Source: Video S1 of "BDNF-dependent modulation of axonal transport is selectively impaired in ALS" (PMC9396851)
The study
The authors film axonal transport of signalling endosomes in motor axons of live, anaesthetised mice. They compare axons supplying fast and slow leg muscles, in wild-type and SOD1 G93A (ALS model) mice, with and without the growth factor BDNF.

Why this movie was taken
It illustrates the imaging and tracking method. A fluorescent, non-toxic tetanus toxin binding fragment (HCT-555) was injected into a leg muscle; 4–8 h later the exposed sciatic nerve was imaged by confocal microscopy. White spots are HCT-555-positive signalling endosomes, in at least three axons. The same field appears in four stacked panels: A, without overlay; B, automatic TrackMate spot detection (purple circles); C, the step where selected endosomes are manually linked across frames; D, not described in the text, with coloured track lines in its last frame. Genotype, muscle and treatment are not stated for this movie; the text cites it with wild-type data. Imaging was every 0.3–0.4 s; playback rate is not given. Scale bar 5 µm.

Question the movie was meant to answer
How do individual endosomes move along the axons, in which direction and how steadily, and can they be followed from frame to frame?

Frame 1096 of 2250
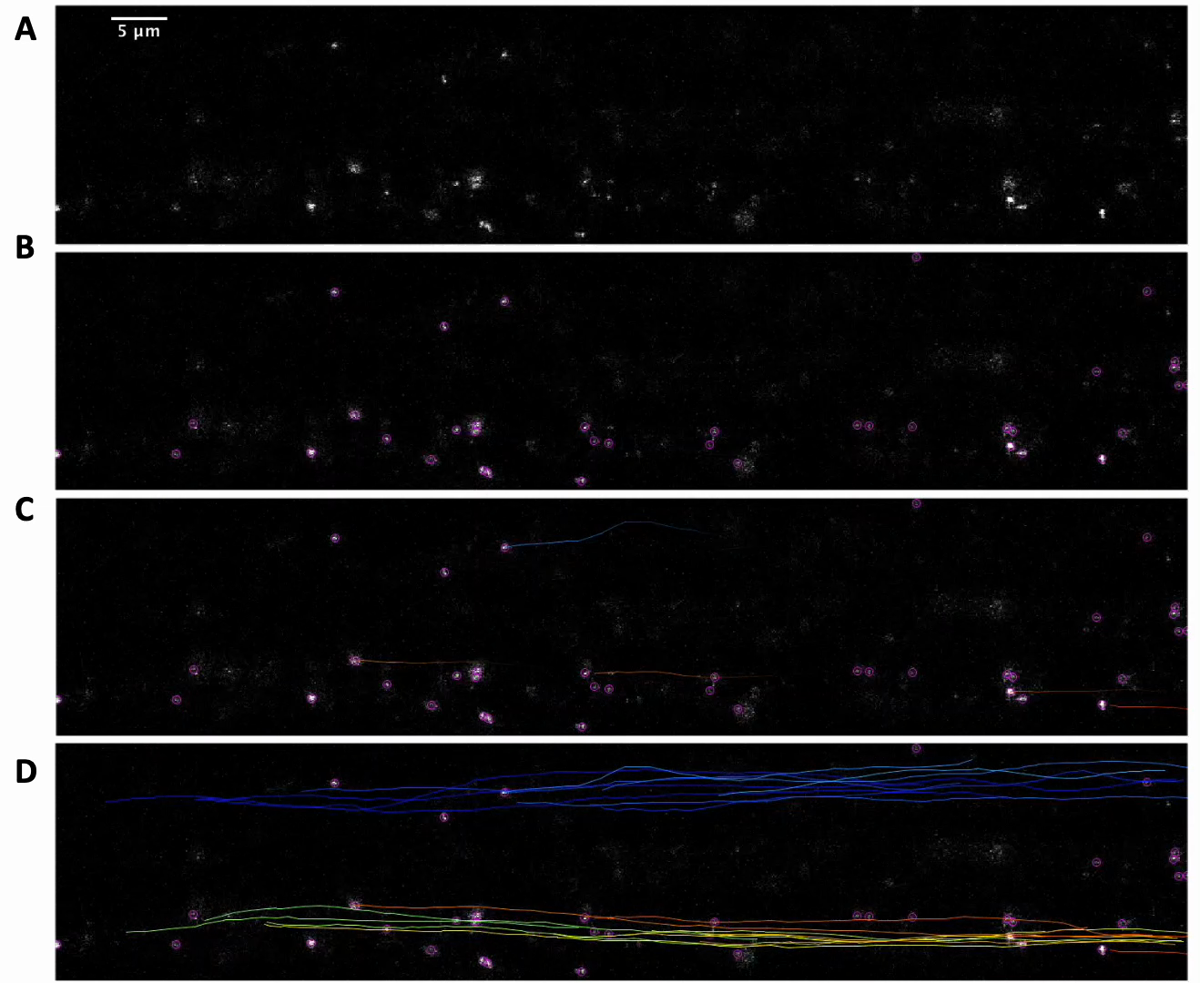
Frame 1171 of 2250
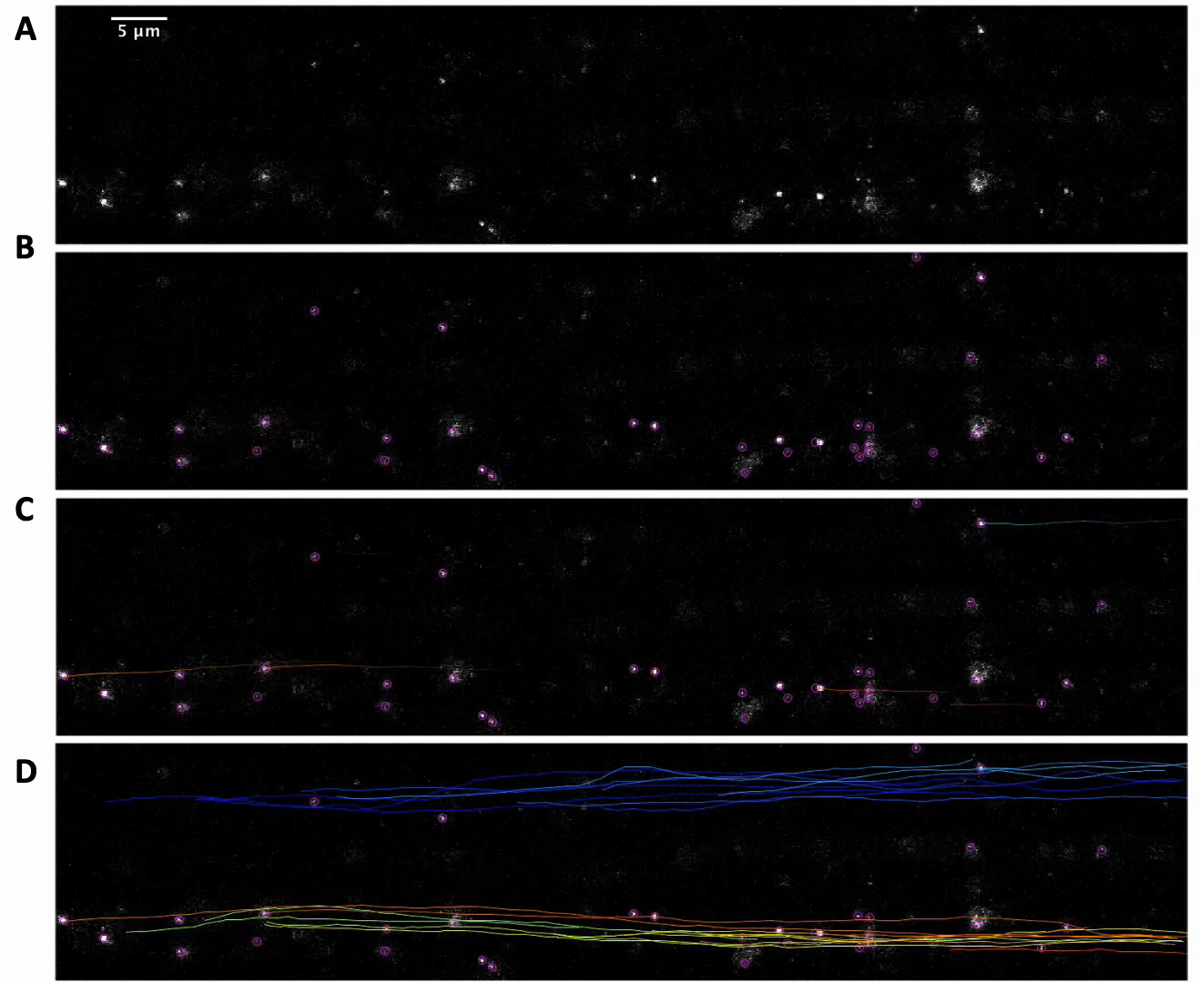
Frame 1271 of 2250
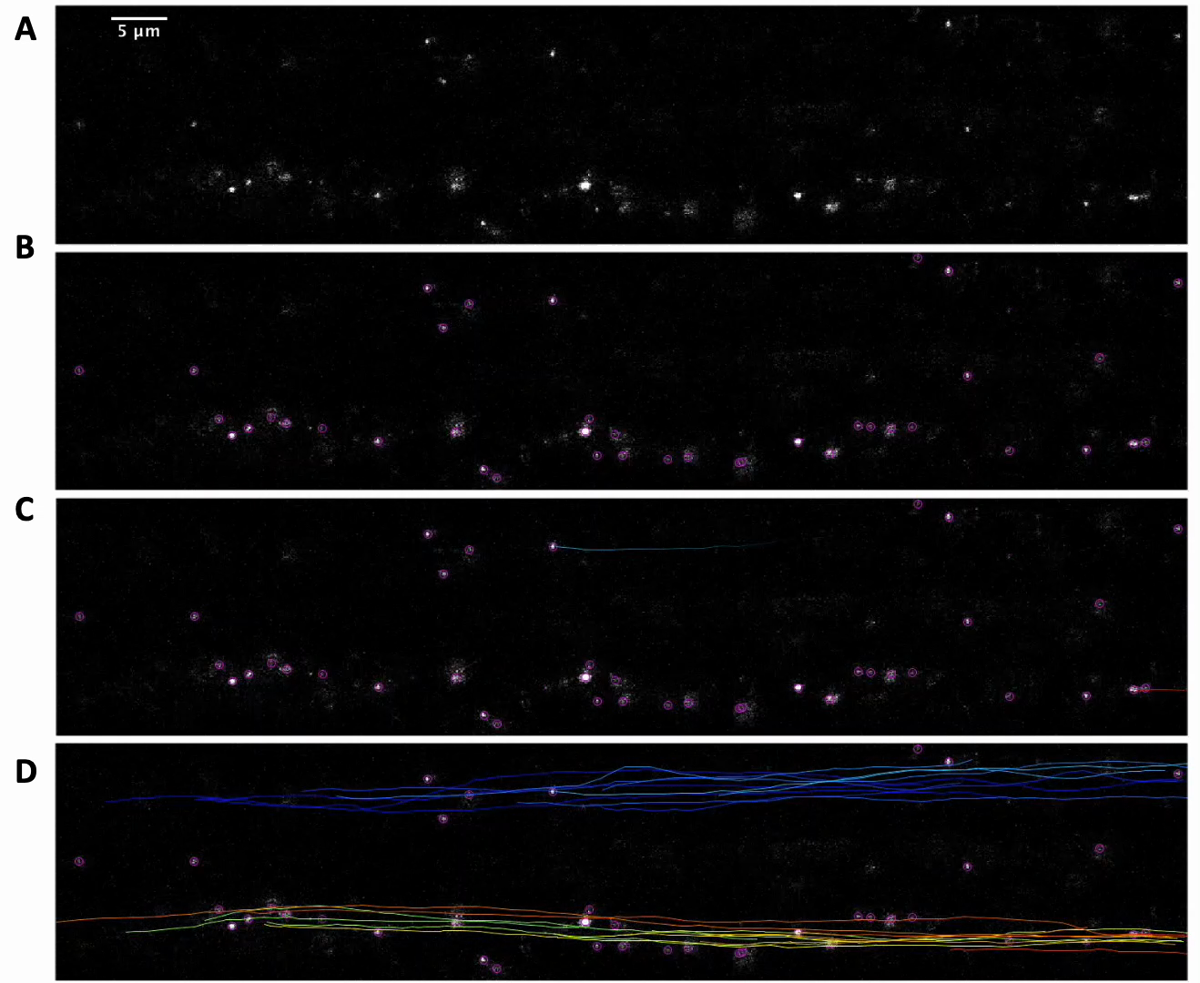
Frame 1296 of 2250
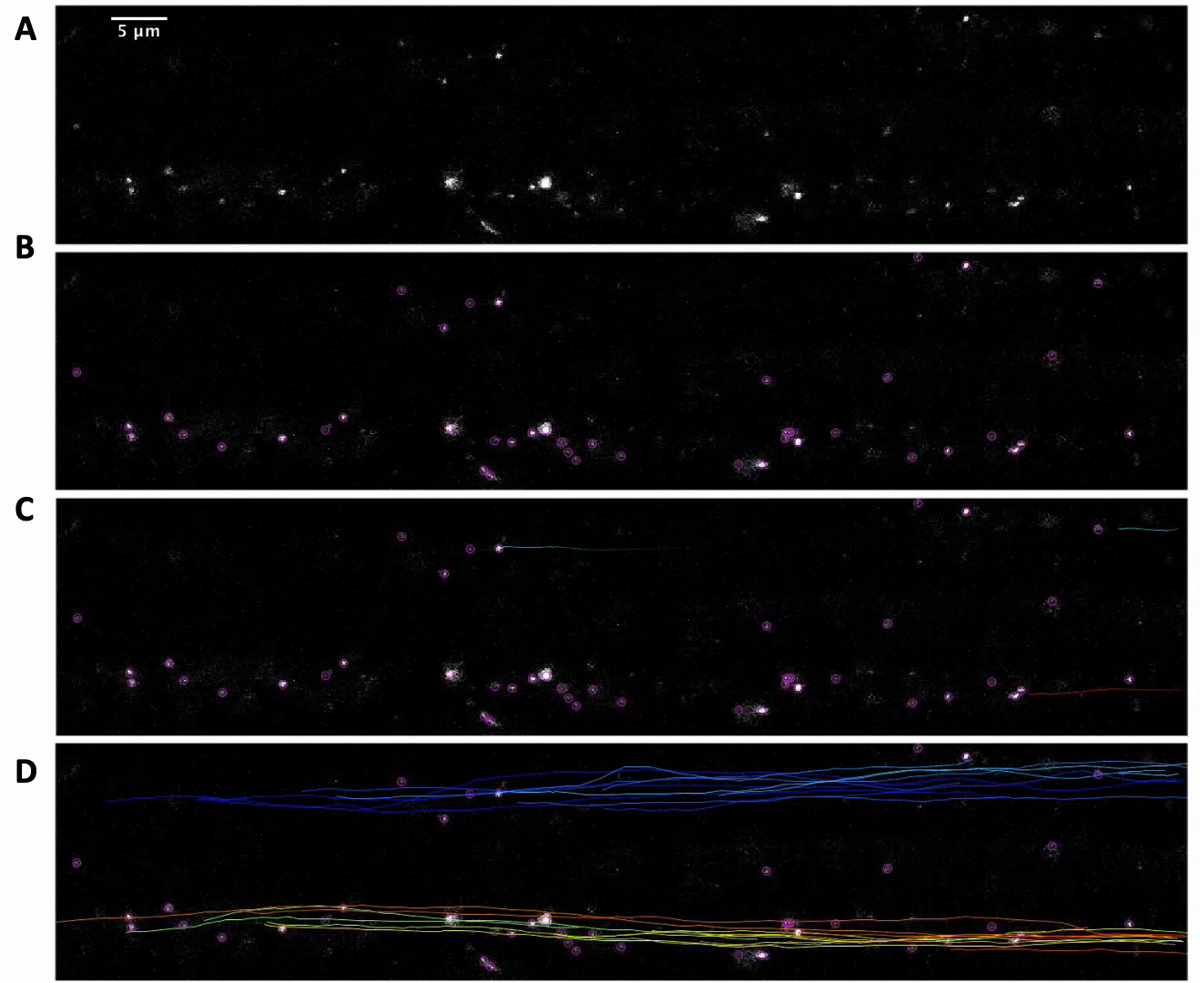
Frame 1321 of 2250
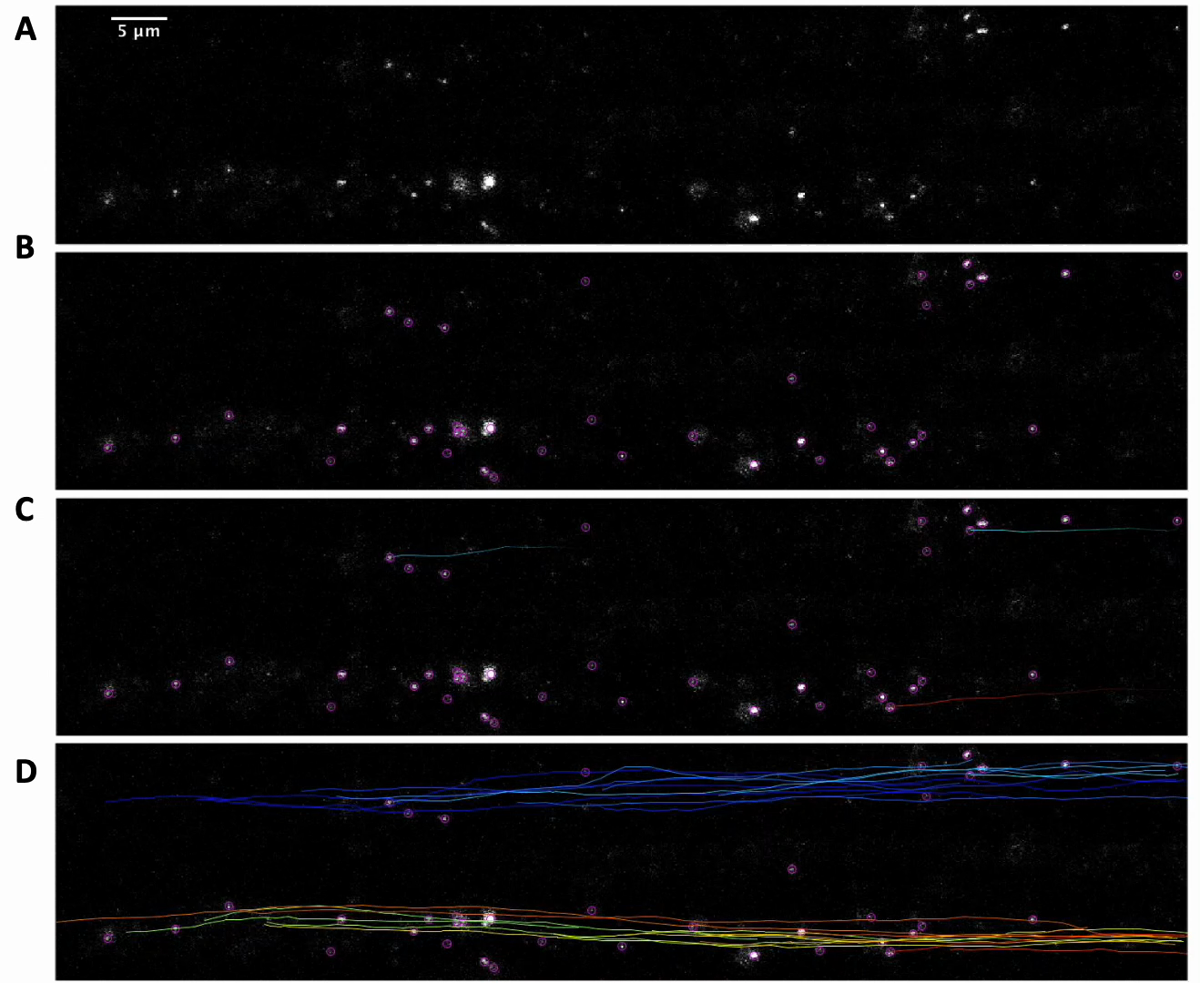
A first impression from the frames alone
Long-lived arrests accumulate in the second half while runners keep normal pace. Seen: several bodies that had been moving stop and stay. A hazy lower-band body stops by about 1155, a linked lower-band endosome by about 1230-1271, and the reversed upper-band endosome by about 1296. Another upper-band site holds cargo at 1498-1797 and again from 1921. In the first half only a few spots were fixed, most of them already in place at the start. Runners still cover about 1 µm per image late. Inference: halts may fall into two classes, brief pauses of a few images and near-permanent captures, and captures may build up through crowding, tissue stress or light exposure. The abrupt brightening near 863 makes faint parked cargo easier to detect, so only bright bodies seen to arrive should be counted.

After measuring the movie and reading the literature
Long stops real; late rise rests on few
Some cargo packages in mouse nerve fibres stop for tens of seconds to minutes while others pass; the number parked doubles partly because the picture brightens, and the smaller rise after that comes from about five bodies, too few to show a trend.

First, what went against the reading and what cannot be run. With brightness roughly steady (frames 900-2190) the number of parked sites does rise, 10.3 to 13.8 at one threshold and similarly at two others. Whether light, crowding or stress causes this cannot be tested: there is no second movie, no light-dose series and no stated genotype.

Tetanus-fragment endosomes run leftward and some stop. Kymographs show cargo arriving and parking at lower x740 (frame 1190 to the end), hazy x400 (1100 to the end), upper x359 (1500-1798), x590 and x515, with runners passing. One cited example fails: the upper endosome near 1296 only paused and had moved 110 pixels by 1321. Arrests also occur in the first half, and parked spots leave in both halves, so this is turnover, not one-way capture.

How much build-up is there? Across the step at 861-865 the background nearly triples while the brightest pixels stay the same. Stationary peaks double at a fixed threshold but are flat or about 30% up when thresholds are scaled; a scrambled control gives zero. The rise inside the later part is carried by about five bodies: without the hazy or split sites it is 8.2 to 10.5, and without x740, x359 and x778 as well it is 7.6 to 8.0. Long stops of 100 images or more number 4 before and 12 after the step at scaled thresholds (chance 0.11), and 3 and 21 at a fixed one (0.001), a count inflated by the step and by split bodies. Late stops are longer at a fixed threshold (p 0.014) but not after scaling (p 0.15). Focus drift may explain hazy x952, which brightens in place.

Stop lengths are not one exponential, but a smooth heavy tail fits slightly better than two exponentials, so two classes of stop are not shown. Runner speed is too sparsely measured to prove an unchanged pace: 0.74, 0.60, 0.87 and 0.54 µm per image.

The source paper names terminal pausing carriers, excludes them, and draws long vertical lines in Fig. S3; Figs 1, 2, 4, S1 and S4 plot only speed and percent paused. The group's protocol says endosome dynamics are stable over an hour; nodes of Ranvier are a known pausing site; cultured axons hold stationary cargo that resumes. I commit to ordinary stop-and-go transport, a brightness step and a few long stops falling late (about 60%), with true capture at about 25%.

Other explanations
1. True progressive capture (crowding, tissue stress, light): about 25%, raised from 15% after a check. For: rise within steady brightness at three thresholds; late stops longer at fixed thresholds. Against: about five bodies in one field; x359 left after about 100 images; no rise in the first 840 frames at thresholds 20 or 30 (slope -0.33 to -1.37 per 100 images, though +0.44 at 60); normalised tests p 0.11-0.15; the group's protocol says dynamics do not change over 1 h. Needs constant light, a light-dose series and a fresh field; none can be run here.
2. Focus or sideways drift as the main cause: about 15%. For: fixed spots drift about 13 px; x952 brightens in place 39 to 173, x778 45 to 200. Against: x740, x359, x590 have incoming streaks; in the later part fixed spots do not brighten together (haze 17.3, 19.1, 19.2; u385 153, 158, 129).
3. Two classes, pause and near-permanent capture: not separable from one heavy tail.
4. Node of Ranvier or other fixed trap: possible locally, no marker.

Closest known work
Nearest: PMC9396851 (source, opened): long stops named, drawn in Fig. S3 and excluded. Left as new: only a stop-length distribution and a count over time from one movie, neither conclusive.
PMC7116510 (passages read): same preparation; says endosome dynamics do not change over 1 h; laser <=2% against phototoxicity. Does not count parked cargo in the passages read.
PMC11544082 (passages read): same probe and nerve; more pausing and accumulation at nodes of Ranvier; same exclusion rule. Spatial, not temporal.
PMC9008462 (passages read): BDNF quantum dots in cultured DRG axons; 77/400 stationary, some later resume; distal pauses 5.3 ± 9.4 s. Same: brief and long stops with release. Differs: culture, probe.
PMC4666412, PMC9867938, PMC5333613 (passages read): methods; pausing and stationary cargo as measures; no build-up in the passages.
PMC10645962 (abstract opening only): jams and blocked roads in crowded cells.

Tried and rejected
Five file frames per image: rejected, period is 3 kept frames. Fixed-threshold count across the step: biased. My first conclusion that the parked number is flat: narrowed, it rises inside the later part. Slant-sum speed: unstable, 0.54-1.13 µm/image. Unmerged tracks split long stops, so merged and recounted; merging still double-counts hazy bodies, so counted distinct sites. Permanent stop at 1296: not found.

